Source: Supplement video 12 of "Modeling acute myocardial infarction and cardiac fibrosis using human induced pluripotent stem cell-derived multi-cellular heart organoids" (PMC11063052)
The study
The authors grow two kinds of 3D organoid from human iPSCs, cardiac organoids (COs, mostly cardiomyocytes) and heart organoids (HOs, cardiomyocytes with fibroblasts and endothelial cells). They expose them to chemical ischemia (cobalt chloride, no glucose), then a 72 h "reperfusion" medium rich in glucose and calcium, and in some experiments 7 days of TGF-β1 (the "IR-fibrosis" condition), and compare their responses.

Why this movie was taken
It belongs to the calcium transient assay on organoids in the IR-fibrosis condition. Videos 11 and 12 are cited together for it; this one is probably the HOs and Video 11 the COs, but neither the caption nor the frames say so. Single panel, whole organoids in fluorescence; green is taken to be the calcium signal (brighter when calcium rises). The indicator is not named in the main text. No clock, scale bar or labels; frame interval and scale are unknown, and many frames are duplicates.

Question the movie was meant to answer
What are the calcium signal and beating of organoids like after this treatment, in rate, size and regularity?

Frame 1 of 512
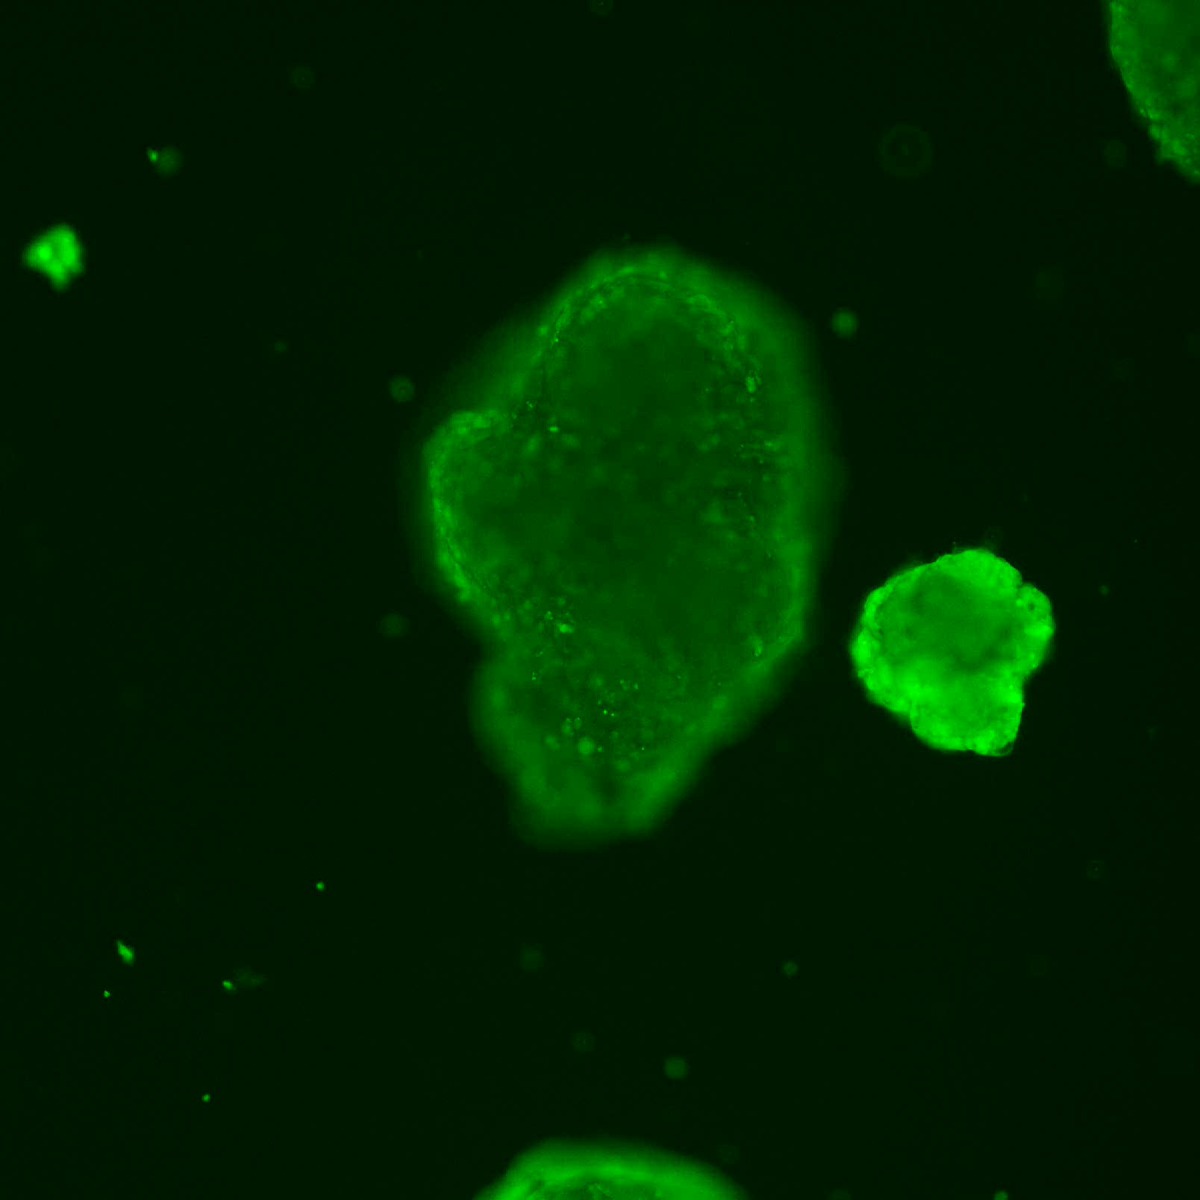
These organoids are balls of human iPSC-derived cardiomyocytes, probably with fibroblasts and endothelial cells if this is the heart-organoid version, that have been through chemical ischemia, reperfusion medium and a week of TGF-β1. In working cardiomyocytes, an action potential opens L-type calcium channels, the entering calcium releases more from the sarcoplasmic reticulum, and the myofilaments shorten. SERCA and the sodium-calcium exchanger then clear the calcium, and gap junctions spread each beat from cell to cell. Ischemia-reperfusion can overload cells with calcium, and TGF-β1 drives fibroblasts to lay down matrix that can separate and stiffen the muscle, so the recording tests whether calcium still rises and falls rhythmically and whether the tissue moves with it.

A large, lobed organoid lies beside a compact, much brighter one, with two more only partly in view. The large one is dim, with a brighter rim and scattered bright spots that may be single calcium-loaded or dying cells, or trapped dye. The small one may hold more resting calcium, but denser dye loading would look the same, and poor dye penetration could explain the dim interiors. One frame cannot separate rest from a calcium peak, so beating remains undetermined.

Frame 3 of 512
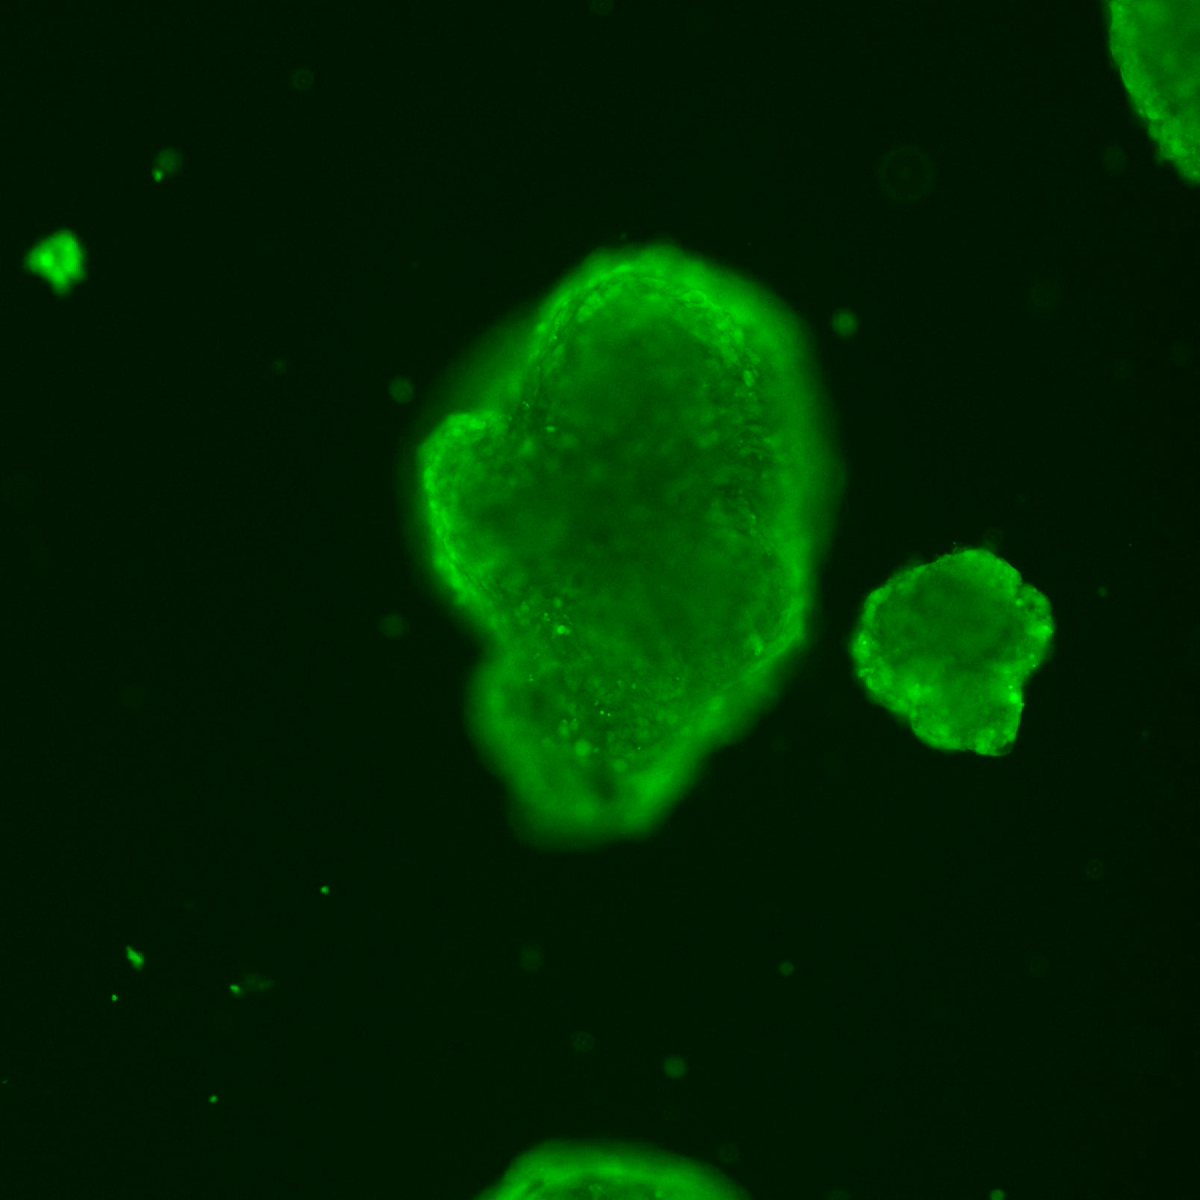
The large organoid is firing a calcium transient. Its cells brighten together within one frame step, from the rim through the interior, and the signal has only partly fallen by now. That fast rise and slower fall fits sarcoplasmic reticulum release followed by clearance through SERCA and the sodium-calcium exchanger. No wavefront is resolved, so the excited tissue is probably well coupled by gap junctions, at least at this frame rate.

The compact organoid does the opposite, dimming as its neighbour lights up, so it was caught near its own peak. About a third of the brightness I offered as possible resting calcium was therefore transient; the rest is still standing signal. Opposite changes rule out a lamp fluctuation and suggest that each organoid runs on its own pacemaker cells, as expected without contact.

The large organoid also contracts. Its top, left lobe and lower lobe are part-way displaced at the calcium peak and furthest displaced now, when calcium is already falling, while the compact neighbour barely moves. Movement trailing calcium is the order of excitation-contraction coupling; in other iPSC-cardiomyocytes, contraction also starts only after calcium has begun to rise [PMC5754453]. The imaged plane spreads by about 1% rather than shrinking, probably because the shortening fibres lie mostly out of that plane. One beat says nothing yet about rate or regularity.

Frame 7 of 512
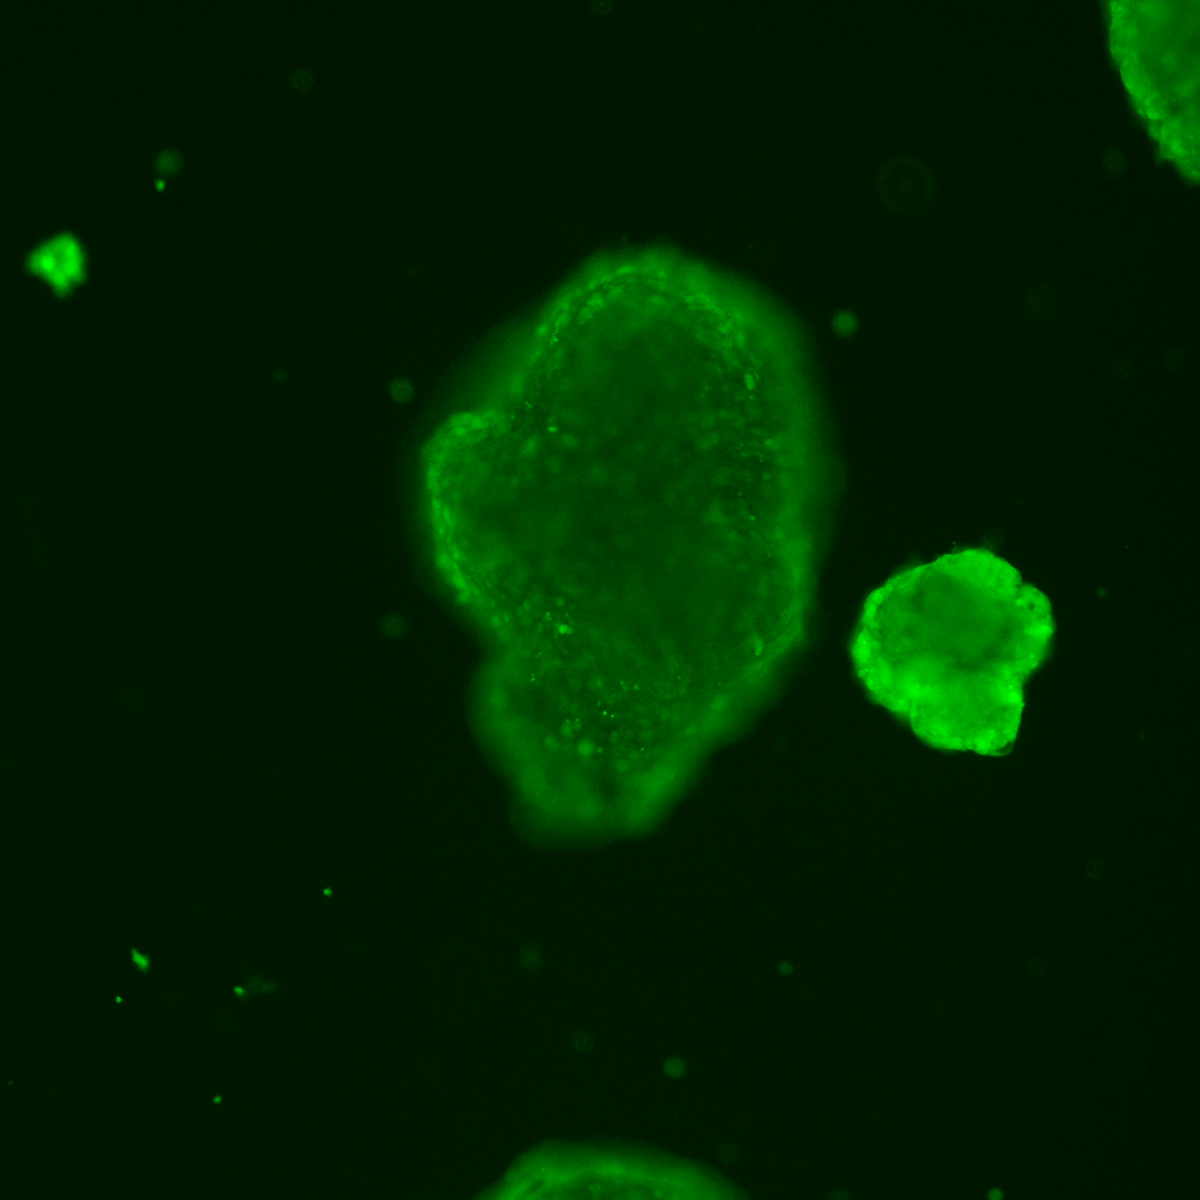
The large organoid is finishing its transient while the compact one fires again. The large organoid's cells dim together, most clearly between frames 4 and 6, as SERCA and the sodium-calcium exchanger presumably return calcium to the store and out of the cell. Its scattered bright spots stay bright through this fall, so they are probably trapped dye or damaged cells that no longer cycle calcium.

The compact organoid jumps in brightness over the same step, strongest in its rim and lower lobe. Since it began the movie bright and then dimmed, this is its second transient, so it can refill its stores and re-excite within about five frames. That supports the idea of independent pacemakers, although one interval cannot show regularity.

The large organoid relaxes: its top and lobes move most of the way back toward their starting positions as calcium falls. Free particles shift far less over this step and do not reverse, so drifting medium does not explain the return. The compact organoid moves too little for shortening to be clear, so its calcium release is better supported than its contraction.

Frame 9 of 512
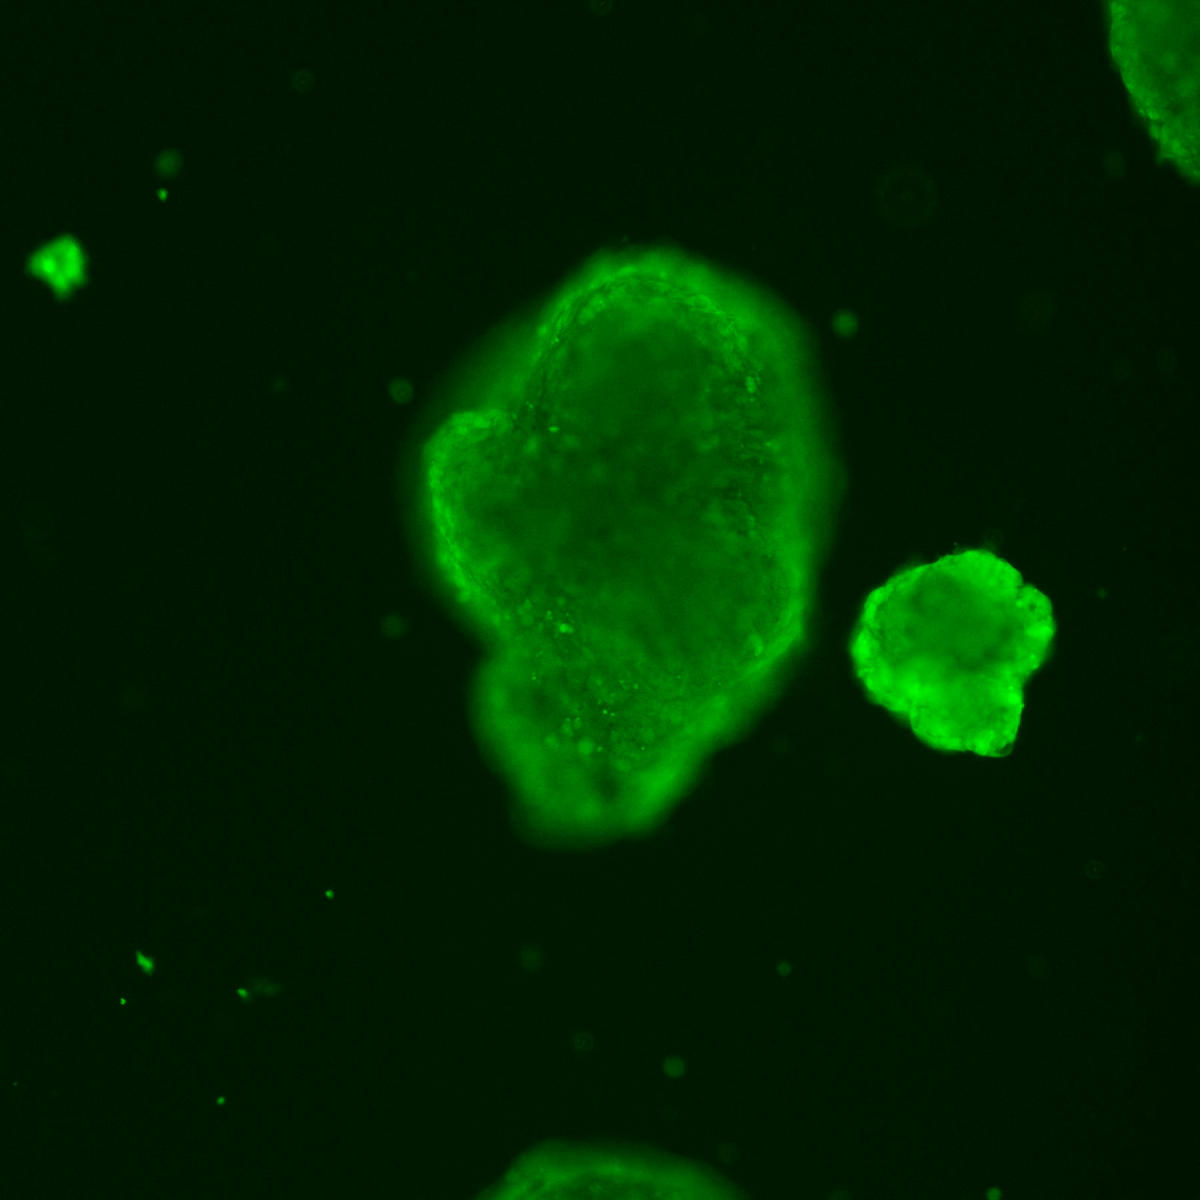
The large organoid is firing its second transient. Calcium rises between frames 7 and 8 through the rim, lower lobe and interior, and frame 9 repeats that image, part-way up the rise, so its cells have refilled their stores and released again. This supports rhythmic excitation, but the opening images lack the repeats seen later and this peak is not yet reached, so the first two beats cannot give a rate.

The compact organoid is still near its peak, while the partly visible upper organoid dims, presumably clearing calcium after its own transient. Different phases across the group fit separate pacemakers.

The large organoid's top and lobes have come fully back to their starting positions just as calcium is rising again. So the same intermediate calcium signal goes with a displaced rim on the fall of the first beat and a resting rim on this upstroke. A brightness artefact would track the signal; this lag is what myofilament force following calcium would produce. Calcium is cycling, and the tissue moves with it after a delay. Whether stiff matrix limits that movement is undetermined.

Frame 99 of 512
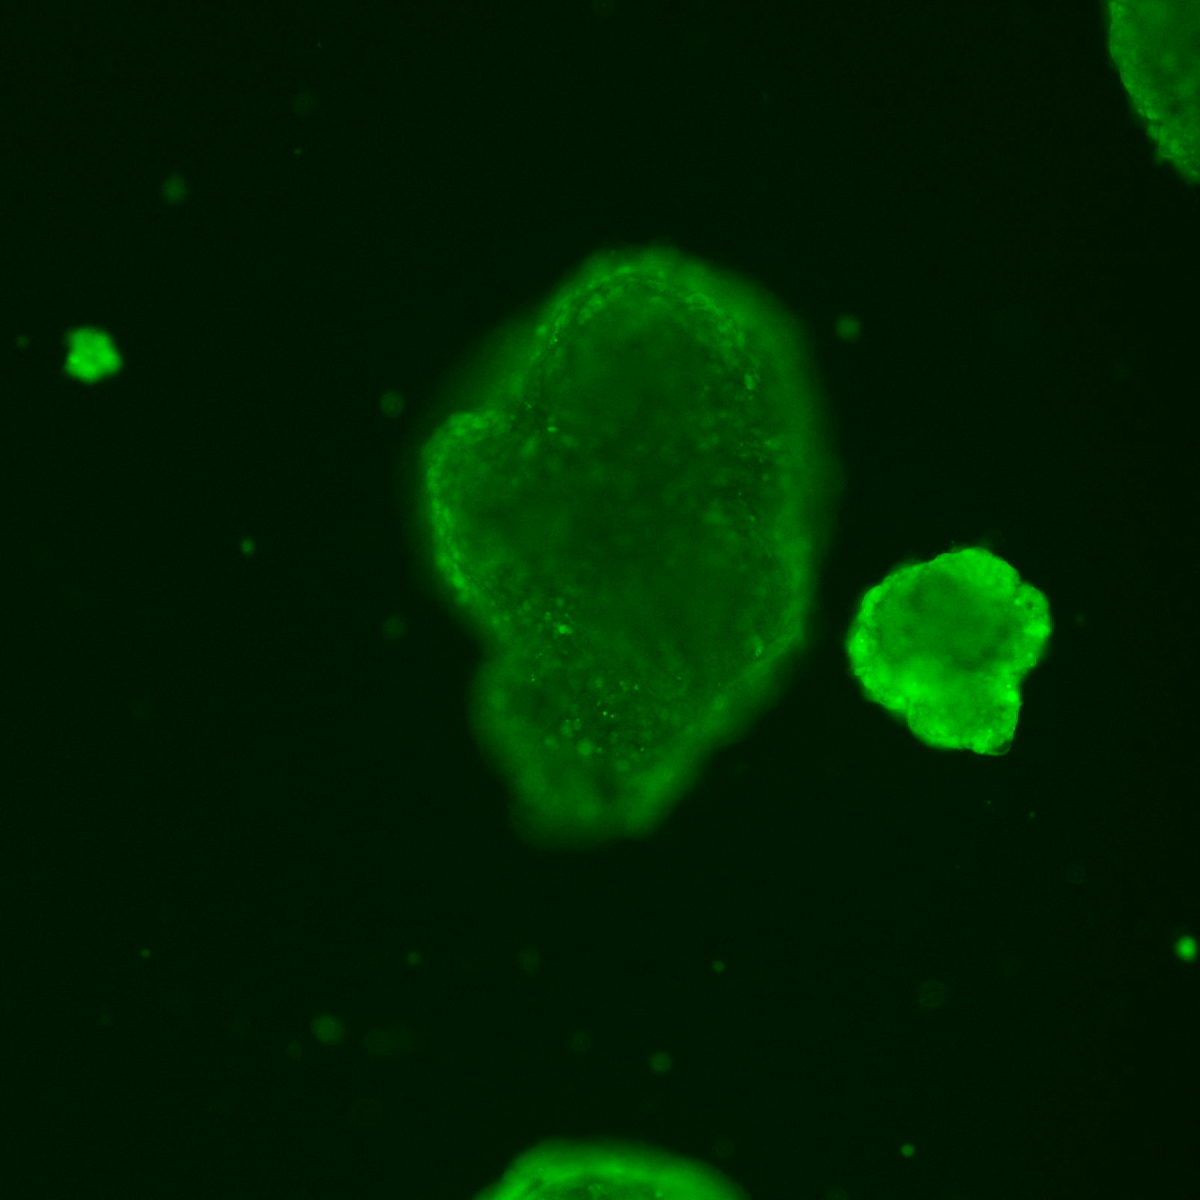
The organoids have kept beating with a steady rhythm. The large organoid fires about every nine recorded frames, ten cycles between frames 2 and 93, with no missed or extra beat evident. In the latest cycle it is bright throughout at frame 93, partly down by 96 and low again at 98 and 99. Its peaks are only slightly lower than at the start, so repeated release and clearance continue. The return to a low level argues against sustained calcium overload in most cells, though fluorescence alone does not give absolute resting calcium.

The compact organoid runs about 10% faster, at roughly eight frames per beat. It therefore drifts from opposite its neighbour, to in step around frames 45 to 59, and back to opposite by about 88 to 99. The two partly visible organoids are slower, at about 11 and 12 frames. Four different steady rates mean four separate pacemakers rather than phase locking.

The large organoid's rim and lobes swing out and back with every beat, about one image behind calcium and by a similar amount each time. Excitation is therefore still coupled to contraction. The size of this movement is not a force measurement, and the compact organoid moves far less.

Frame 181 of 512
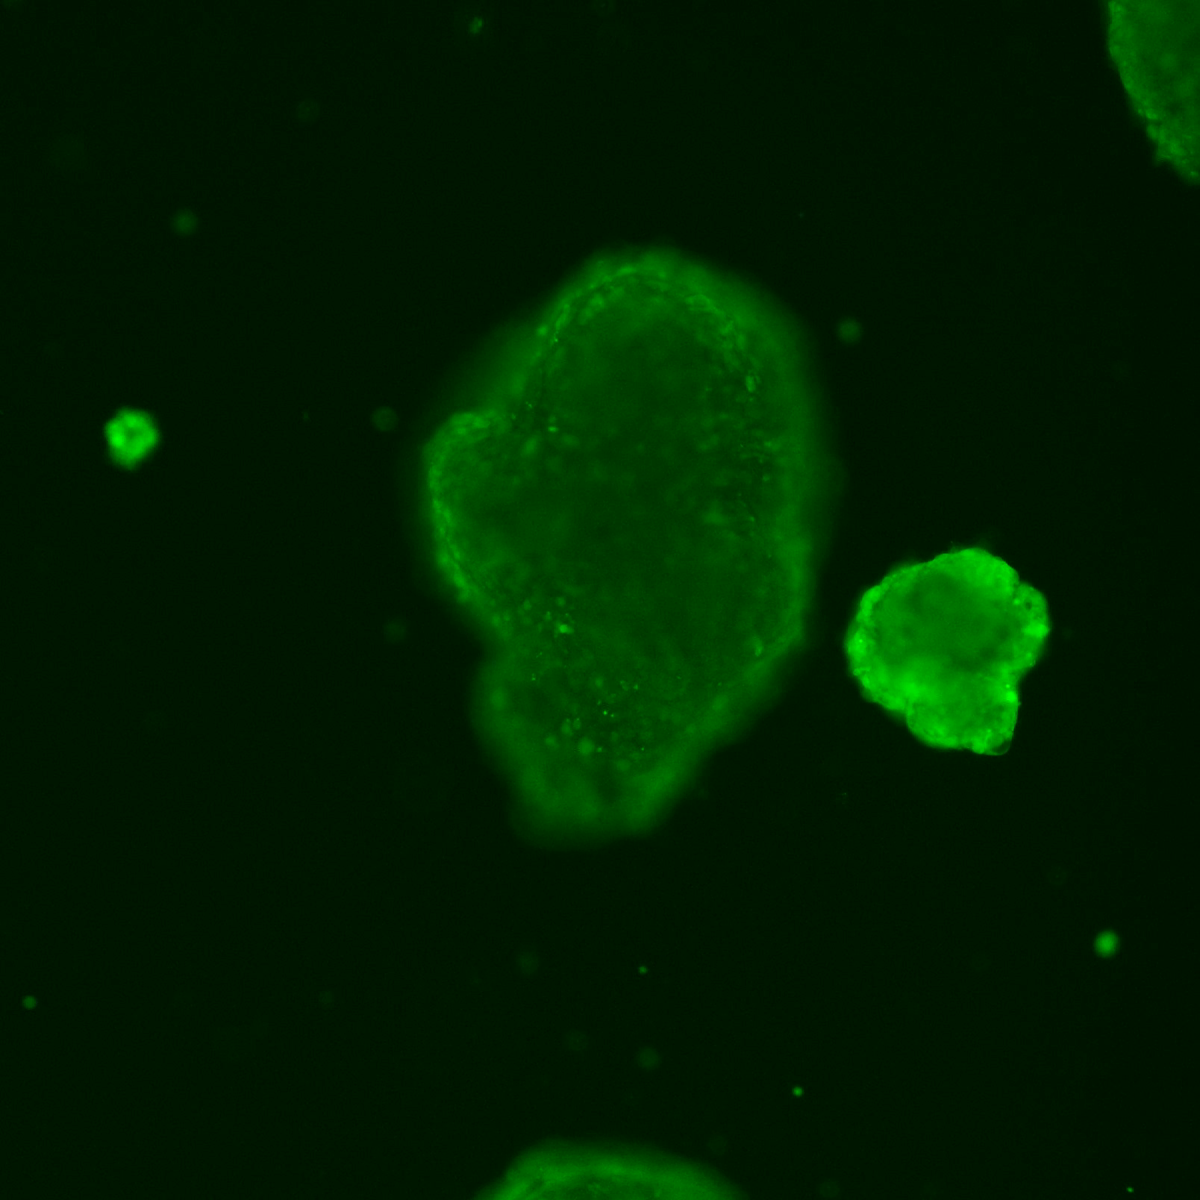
The large organoid has fired through about eight more beats since frame 99 and is caught again at low calcium. Its peaks are modestly lower than before, its trough only a few percent lower, so there is no sign of calcium building up between beats, as failing SERCA or exchanger clearance might cause. Part of the lower peak is probably bleaching, since the loose, non-cycling cell cluster also dims slightly. From about frame 173 long repeated images hide beats, so the near-stillness here is a gap in the record and not a pause of the tissue.

The compact organoid is bright while its neighbour is low, but this is one point in a slow slip. It was opposite around frame 111, in step around 130 to 146, and is nearly opposite again now. That is what two steady pacemakers with slightly different rates would do.

The large organoid's bright spots keep their places, strengthening the reading of trapped dye or non-cycling cells. A loose cell cluster drifts and turns, probably carried passively by the medium. The large organoid's rim kept swinging out and back with each resolved beat, by about the same amount as before, so contraction accompanies calcium release.

